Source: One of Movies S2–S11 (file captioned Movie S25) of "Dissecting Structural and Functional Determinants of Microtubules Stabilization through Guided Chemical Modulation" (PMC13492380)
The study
The authors make paclitaxel derivatives that stabilise microtubules and test how they affect microtubule structure, motor-driven transport and Tau binding.

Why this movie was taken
To follow intracellular transport in living, undifferentiated human SH-SY5Y neuroblastoma cells. Red is most likely a Cy5-labelled peptide, either Cy5-DBP (binds dynein light chain LC8) or Cy5-KBP (binds kinesin-1 light chain KLC1). Grey appears to be transmitted light. Cells received DMSO, paclitaxel, FTX2, 1a or 1b (drugs at 1-2.5 µM); the treatment here is not known. Confocal two-layer z-stacks, one every 1.793 s for 3 min; printed clock 00:00 to 02:59 (min:s). Single panel. Scale bar 10 µm.

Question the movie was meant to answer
How do the labelled particles move inside the cell over three minutes, how far and how fast?

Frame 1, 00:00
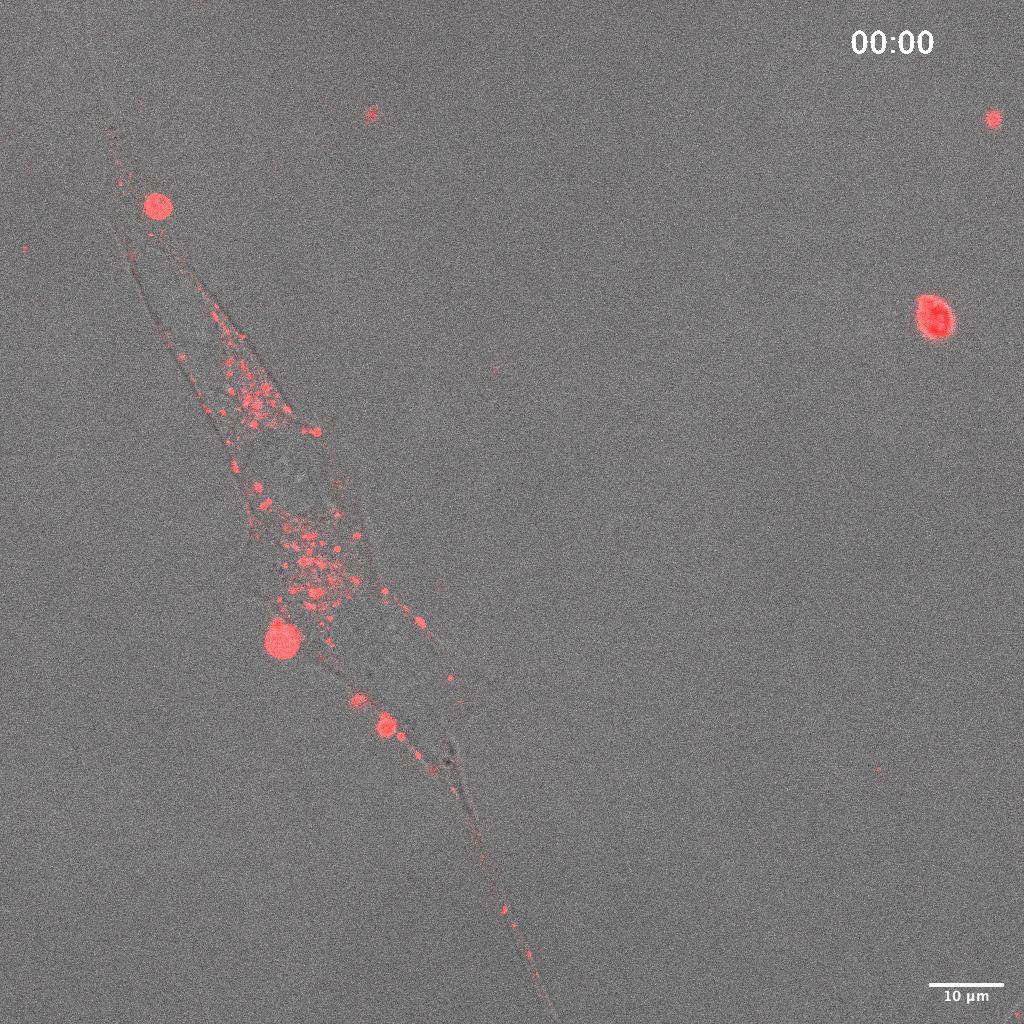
An undifferentiated SH-SY5Y neuroblastoma cell moves organelles along microtubules, with kinesin-1 generally walking toward plus ends, often outward, and dynein toward minus ends, usually near the nucleus. The Cy5 peptide, probably a ligand for dynein light chain LC8 or kinesin light chain KLC1, is meant to reveal cargo tied to this machinery. Taxane-type drugs bind the tubulin lattice and could alter the tracks on which motors walk; whether this cell received one is unknown.

At the start, the cell is stretched and spindle-shaped, with a thin process extending beyond the field. Discrete puncta, roughly a micrometre or less, crowd two cytoplasmic regions flanking a particle-poor area that is probably the nucleus. Such compartmentalised signal, rather than a diffuse haze, suggests the peptide sits in vesicles, probably endosomes or lysosomes taken up from the medium, although motor-bound clusters cannot be excluded. Sparser puncta line the cell margins and string along the process, where microtubules typically run lengthwise, so directed runs should be easiest to recognise there. Three bodies about 3-5 µm across at the cell edge are too large for ordinary transport vesicles; similar ones lie away from the cell, so they are probably peptide aggregates or labelled debris. A single frame cannot yet tell moving cargo from stationary.

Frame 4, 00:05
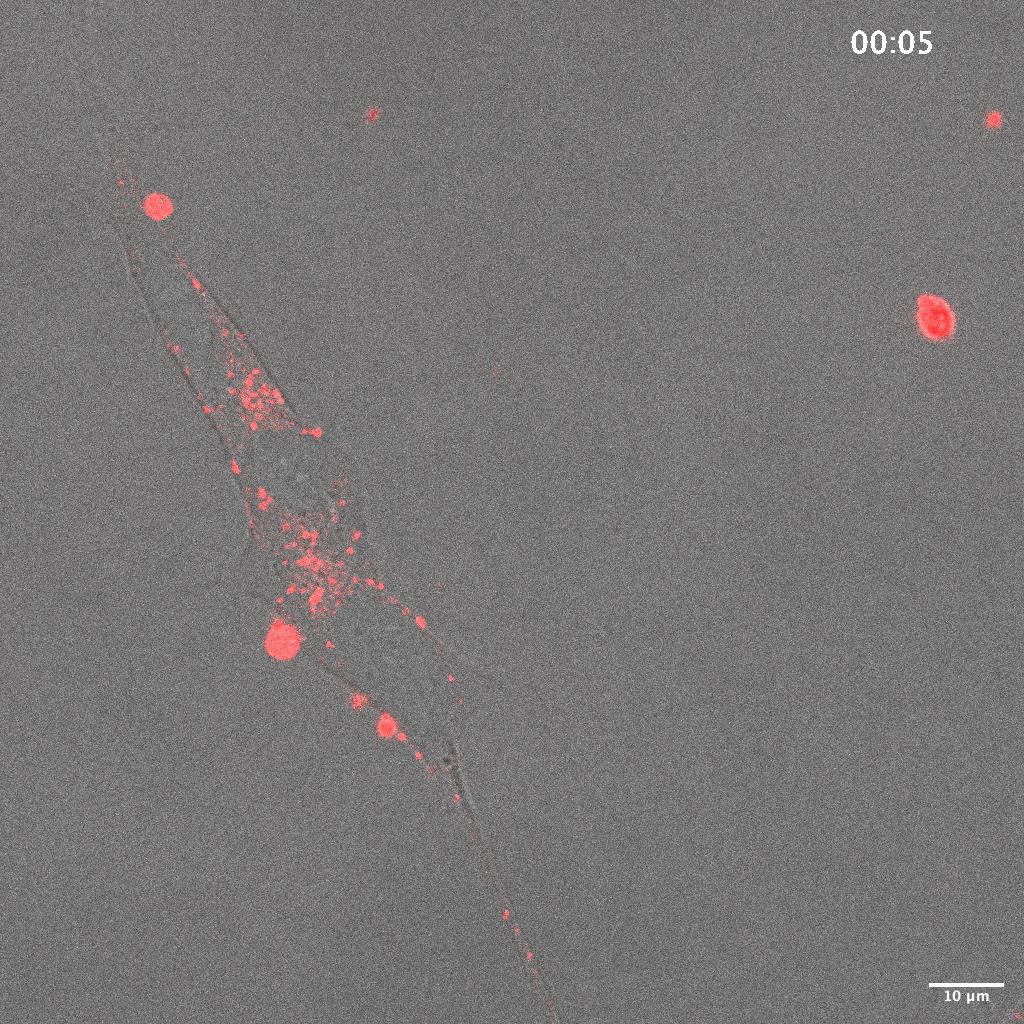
The cell is already carrying some cargo along its length, while most stays near home. The clearest runner is probably one punctum followed along the cell margin: it moves away from the nucleus in every step, covering about 5 µm in 5 s, or roughly 1 µm/s. That steady direction and speed fit motor-driven transport better than diffusion. An outward run suggests kinesin if microtubule plus ends face the tip, but their polarity is not visible, and dynein can reach similar speeds.

Other puncta behave differently. One slips about 1.5 µm from the edge of the dense cluster beyond the nucleus into the marginal string, then almost stops; a larger punctum farther along stays put, and those in the process shift by less than 1 µm. Such cargo may be pausing, tethered, or pulled by opposing motors. Puncta inside the clusters rearrange, but crowding prevents reliable tracking. The large bodies at the cell edge stay fixed, supporting their reading as aggregates or debris and excluding stage drift as the source of the runs.

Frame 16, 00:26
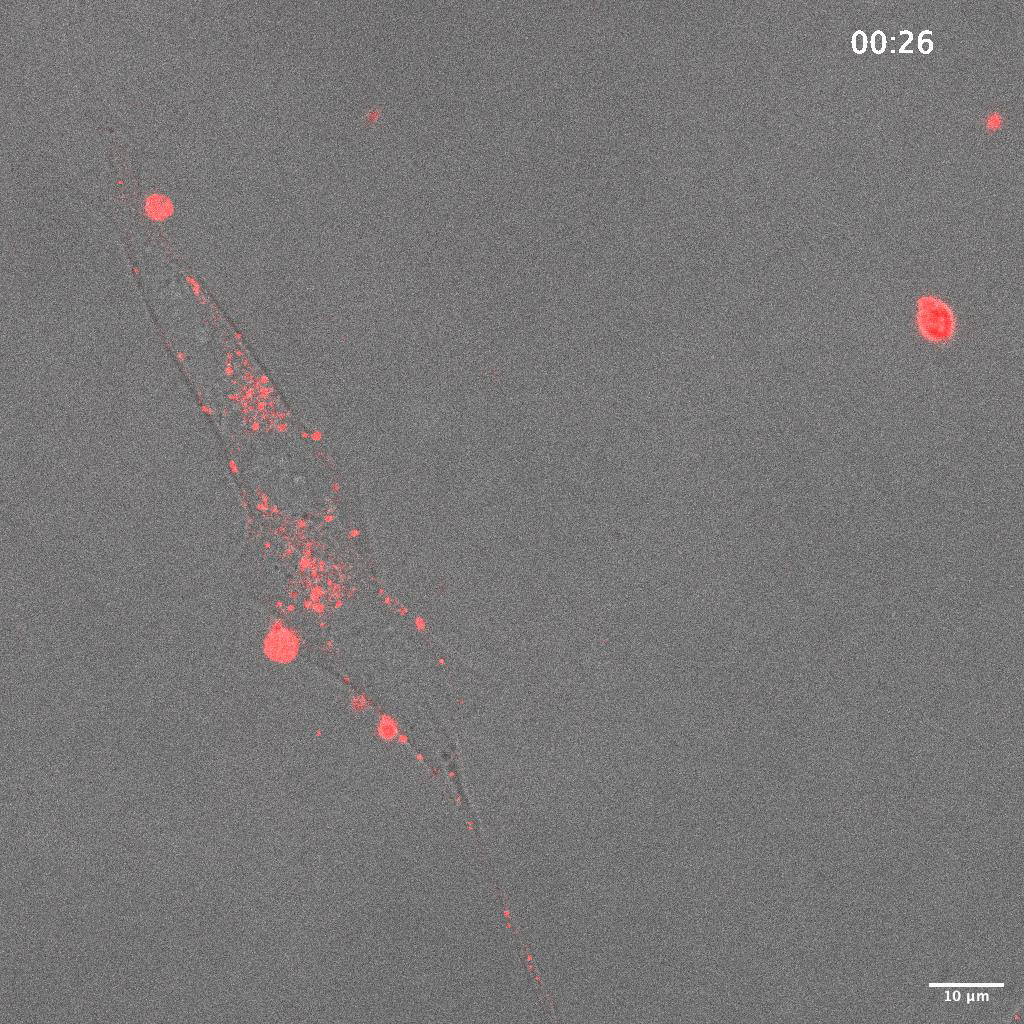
Cargo near the cell's tapered end, the end without the long process, probably reversed direction, as if opposing motors share the same vesicle. The outward traffic of the opening seconds continues as at least two puncta close together, one of which reaches about 6 µm farther toward the tip by 00:10-00:14, at 1 µm/s or more. A spot lingers there until about 00:17, then returns step by step, covering about 6 µm toward the nucleus by 00:26, near 0.7 µm/s. If these are the same cargo, the out-pause-back sequence suggests kinesin and dynein taking turns, although switching between oppositely oriented microtubules could do the same.

On the margin nearer the long process, a resident punctum still holds its place at 00:19, while a second one, first separate from it at 00:17, already lies about 2.5 µm closer to the nucleus. The second is therefore probably a different cargo that moved inward and then stopped; the resident fades from view by 00:24. The larger punctum nearer the nucleus and two puncta in the process barely move, so active tracks coexist with stalled or tethered cargo. Extra puncta at the process base may be new arrivals, but their routes are unresolved. The two clusters reshuffle without dispersing, so most cargo remains near the nucleus.

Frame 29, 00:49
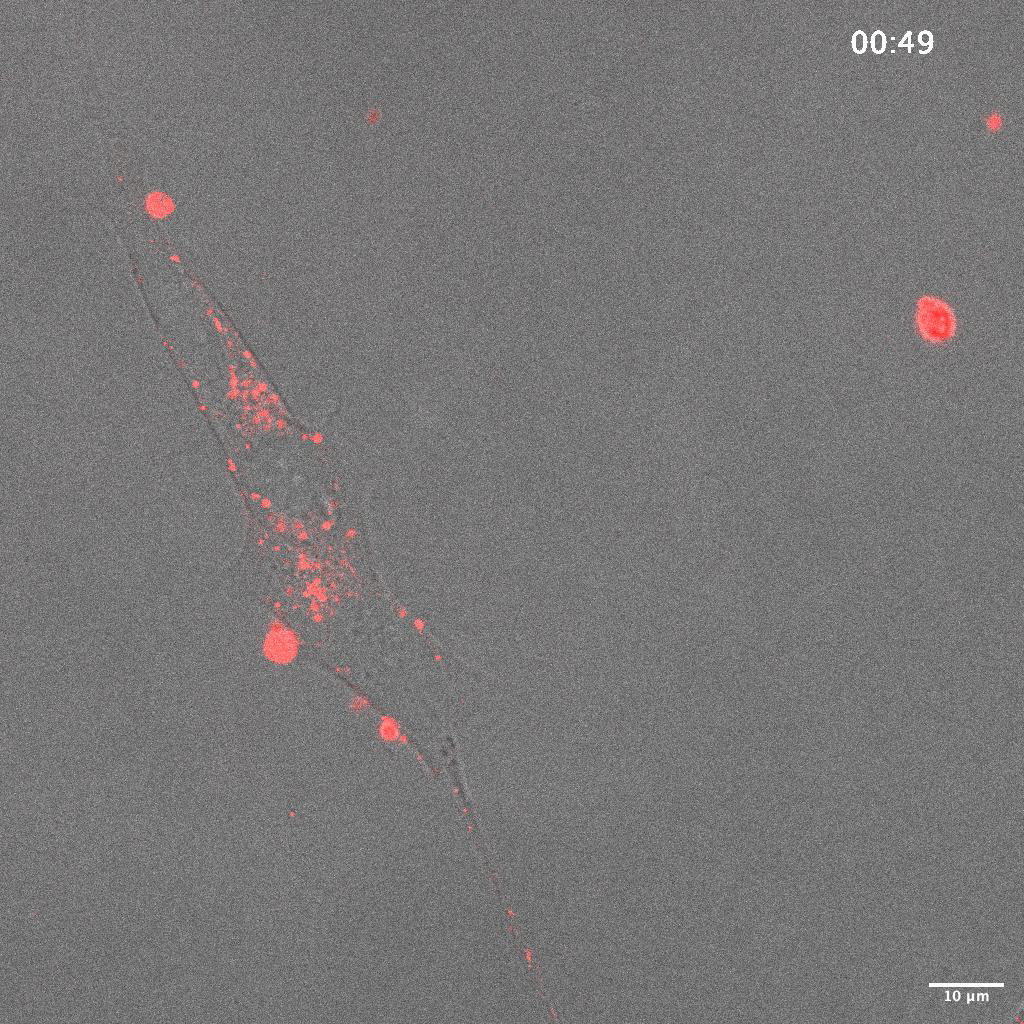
Inward transport continues at the tapered end of the cell, but in bursts. The elongated cargo that had just turned back moves about 5 µm farther toward the nucleus by 00:35, near 0.6 µm/s, which makes its whole return from the tip about 10 µm. A similar spot then lies 4 µm or more farther out by 00:40, and moves back inward about 4 µm between 00:42 and 00:49. If this is one cargo, it made a fast setback within a mainly inward trip, as expected if dynein predominates and kinesin remains engaged. A second cargo would look alike, and a faint spot already lay at the outer position at 00:35.

At the base of the long process, a punctum runs the other way, about 4 µm outward between 00:31 and 00:38, near 0.6 µm/s; it halts and slips back more than 1 µm by 00:45. The two ends of the cell are thus not moving cargo in step.

On the margin opposite the first route, a punctum approaches the nucleus by about 4 µm, mostly in two short advances separated by near-stalls. Motor detachment or obstacles on the microtubule could cause such pauses.

Other cargo stays anchored: puncta beside the nucleus, the large marginal punctum and those in the distal process barely shift. The smaller puncta between that large one and the cluster are fewer, having rejoined the cluster or left the imaged layers.

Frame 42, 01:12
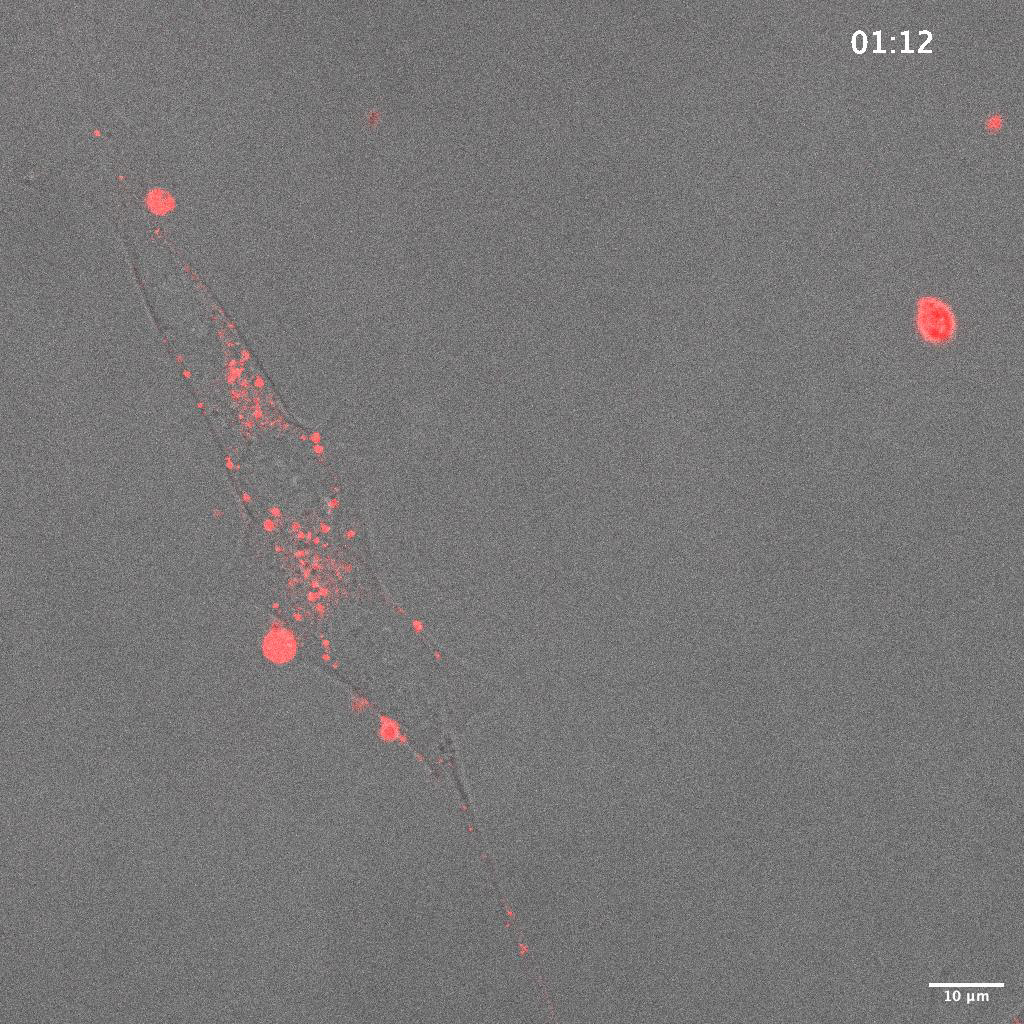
The cell now moves cargo in opposite directions at its two ends, so neither direction holds for the whole cell. Near the tapered tip, a punctum goes inward about 5 µm by 00:59. Two puncta then probably move outward in tandem, each by nearly 6 µm between 00:59 and 01:03, at about 1.6 µm/s, keeping their spacing; by 01:06 a spot already lies about 3 µm back toward the nucleus. Kinesin could drive the fast pair if plus ends face the tip. A fainter punctum at the far tip has been there from the start and does not mark an arrival.

Toward the long process, a punctum near the process base travels inward by about 5 µm between 00:57 and 01:13, only about 0.3 µm/s, while another emerges just outside the cluster edge by 01:08. Together they form a short file that is arriving as much as leaving.

Along the nuclear edge, a small punctum leaves the tapered-end store and creeps about 6 µm toward the other store by 01:03, then turns back by nearly 3 µm by 01:08, so cargo can pass between the stores' surroundings. Its larger neighbours there shift by 1-2 µm at most. The large marginal punctum stays put, and one in the distal process creeps only about 1 µm inward, so local tethering persists.

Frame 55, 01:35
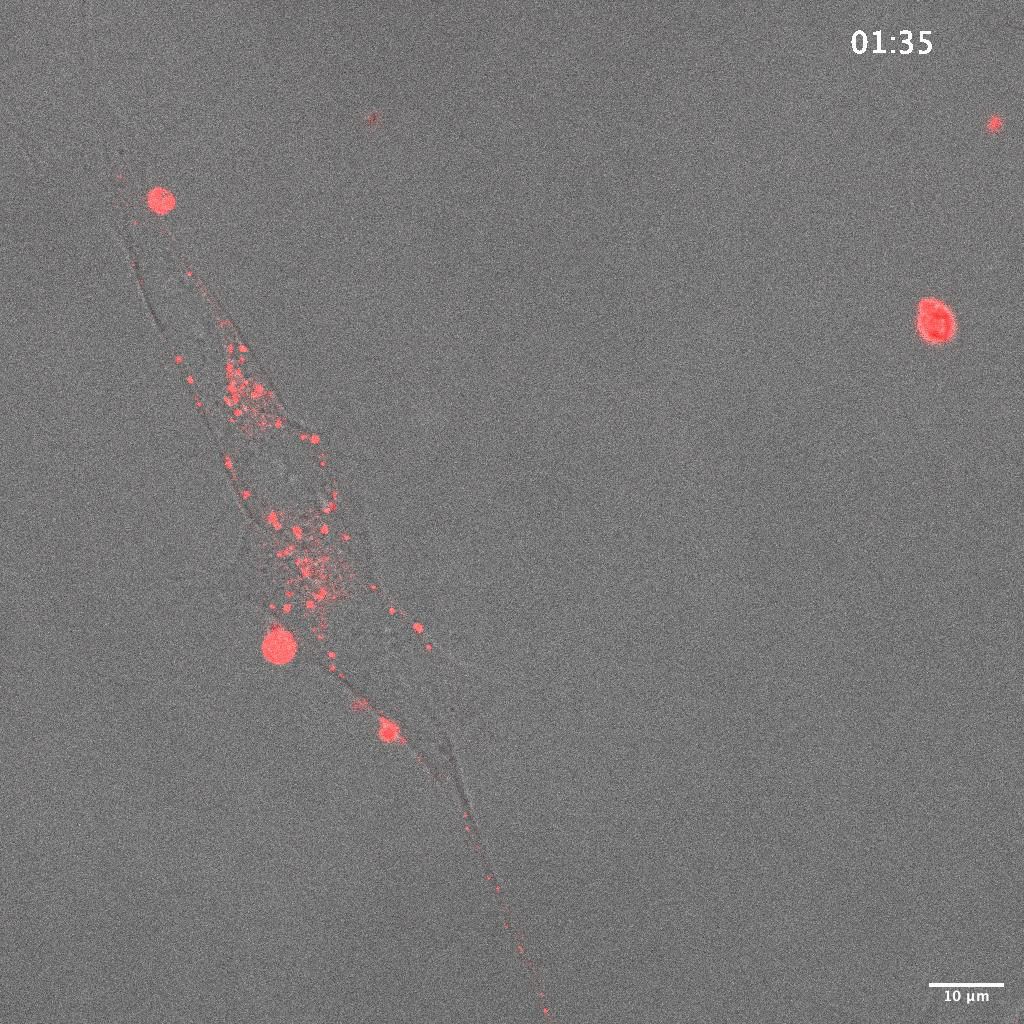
The cell keeps moving cargo both ways, with neighbouring cargoes choosing different directions. On the margin carrying the large stationary punctum, a smaller one separates from that resident at about 01:25 and runs about 6 µm toward the cluster by 01:35, near 0.7 µm/s, with another appearing behind it. Dynein would suit this if minus ends lie near the nucleus. The large cargo stays put, so its immobility is probably a local tether or motor balance rather than a failed track.

At the process base, one punctum swings outward about 3 µm by 01:20, waits until 01:25, then comes back about as far by 01:31 and meets its neighbour from the cluster edge. This out-pause-back trip again suggests opposing motors on one cargo.

At the tapered end, a punctum probably runs about 5 µm inward to the cluster edge between 01:18 and 01:22, near 1.5 µm/s. By 01:27 another spot appears about 5 µm beyond that edge and stops. It did not come from the edge, where a punctum remains throughout; a similar spot at 01:15 suggests a recurrent pausing site.

Beside the nucleus, one of the paired puncta is lost between 01:22 and 01:24, by movement, merging or defocus. In the process, the brighter pair gives way to fainter puncta whose routes are unresolved.

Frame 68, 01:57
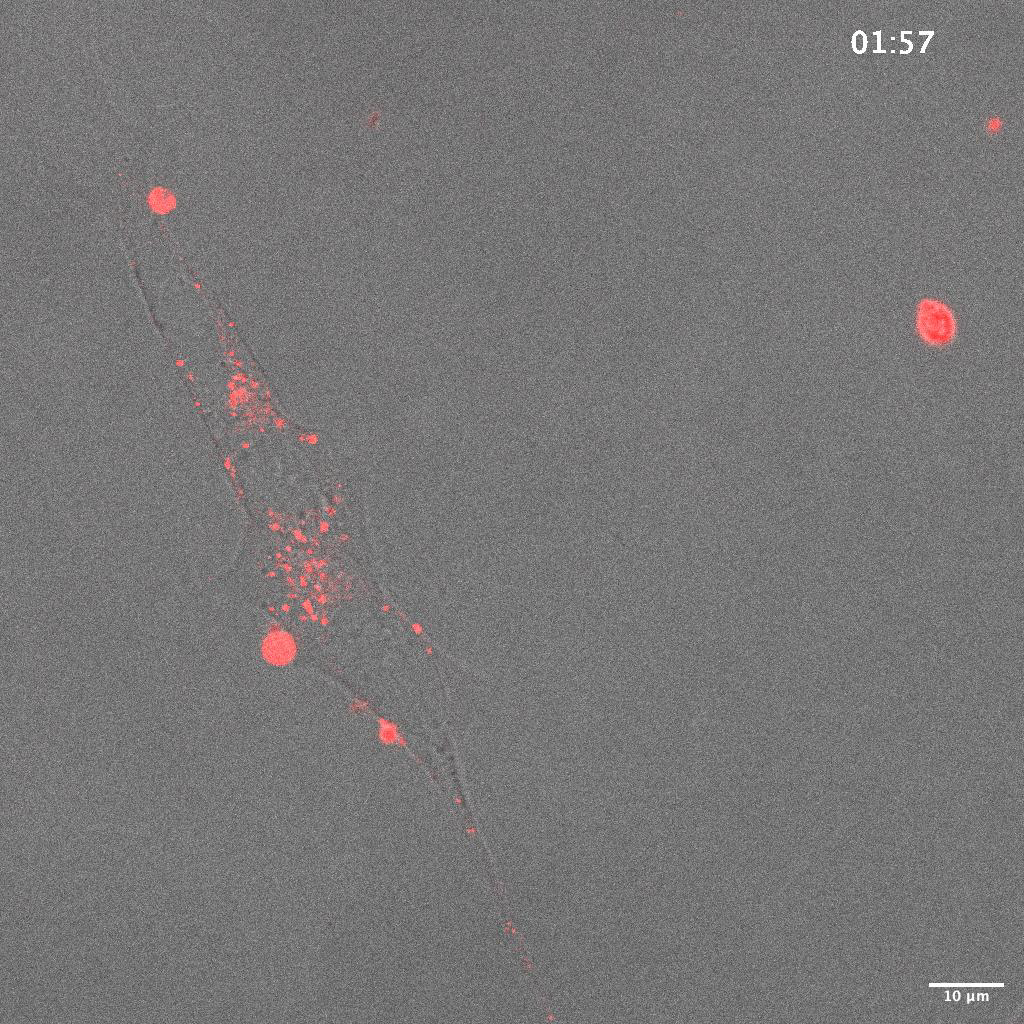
The cell moves more cargo inward than outward in this interval. At the tapered end, a punctum travels about 5 µm toward the nucleus between 01:54 and 01:57, near 1.4 µm/s, a pace and straightness that fit a motor better than drifting; dynein is likely if minus ends lie near the nucleus. Toward the long process, the inner punctum of the short file waits just outside the cluster until about 01:47, then moves about 2 µm closer by 01:50. A fainter one at the outer end fades and is seen again in place by 01:54, so the file is not wholly retrieved.

Beside the nucleus, a punctum appears about 3 µm from a resident one at 01:42, and by 01:45 the two probably overlap as one elongated spot. That implies about 1 µm/s or more, so this route carries traffic past cargo that stays put. Separate puncta are visible again afterwards, so there is no evidence of vesicle fusion.

The large marginal punctum remains fixed, but its smaller neighbours move apart and return. The one on its nuclear side shifts about 2 µm toward the cluster by 01:50, the outer one about 1.5 µm the other way while dimming, and both come most of the way back by 01:54. Such short excursions around a resting place could reflect opposing motors or a flexible tether.

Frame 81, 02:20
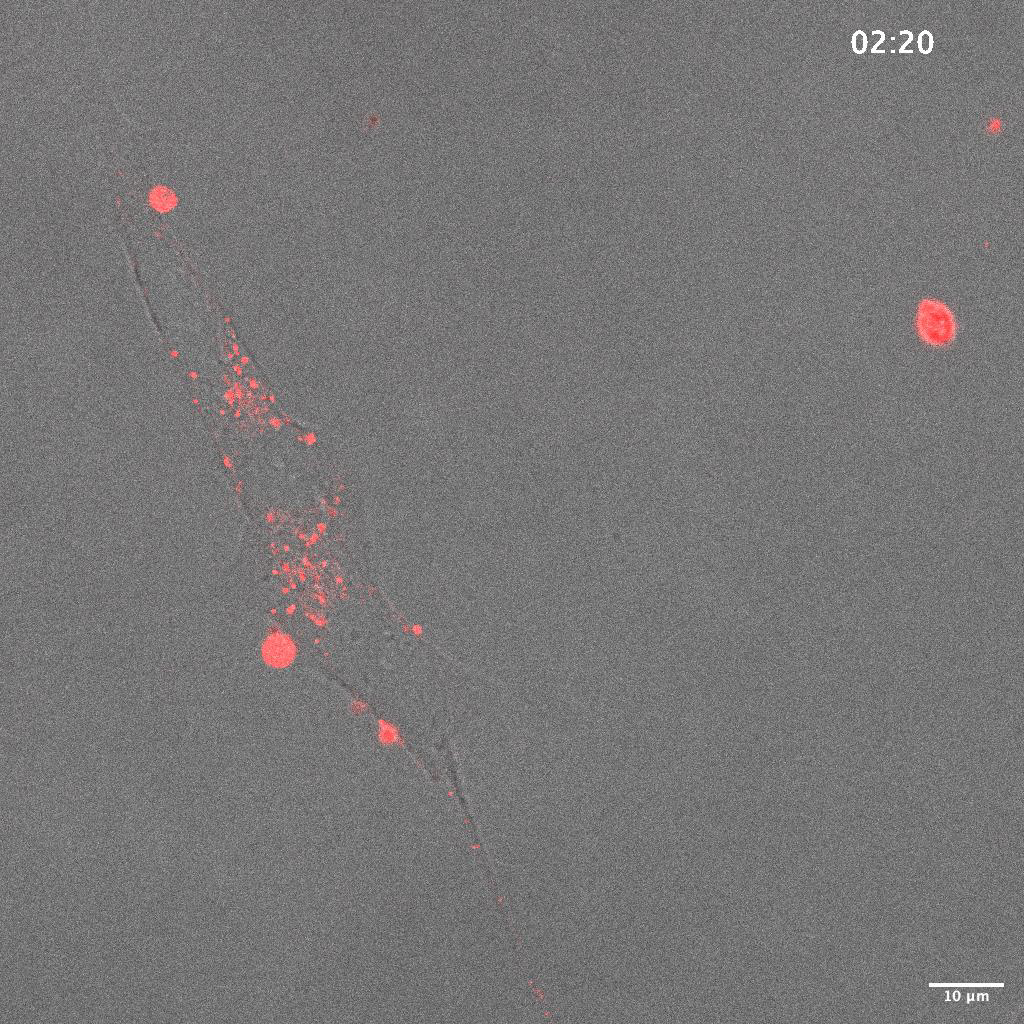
The cell continues to move cargo in both directions, with long trips as well as short ones. At the tapered end, the punctum that had been coming inward pauses until about 02:01, then continues about 5 µm to the cluster edge by 02:08, near 0.7 µm/s. From its first sighting it has covered almost 10 µm, the kind of long, interrupted inward run expected of dynein. Another punctum then occupies the place where it paused, supporting a recurrent pausing site.

On the margin with the large stationary punctum, a smaller one moves about 2.5 µm toward the cluster by 02:02, stops, and meets another already waiting near the cluster edge by 02:08. Meanwhile a second small punctum closes on the large one from its outer side, merges with its outline by about 02:08, and a punctum of similar size emerges on the nuclear side from 02:11. It has probably slipped past, about 4 µm in all at only 0.2 µm/s, so the large cargo does not block its track; an exchange of cargo cannot be excluded.

On the opposite margin, two puncta draw close by 02:01 and shift outward together by about 1 µm, overlapping until about 02:09. One then stays, while the other probably moves about 3 µm toward the nucleus by 02:20. Neighbouring cargoes thus probably behave independently, consistent with motor balance being set on each vesicle. Cargo in the process changes arrangement without traceable routes.

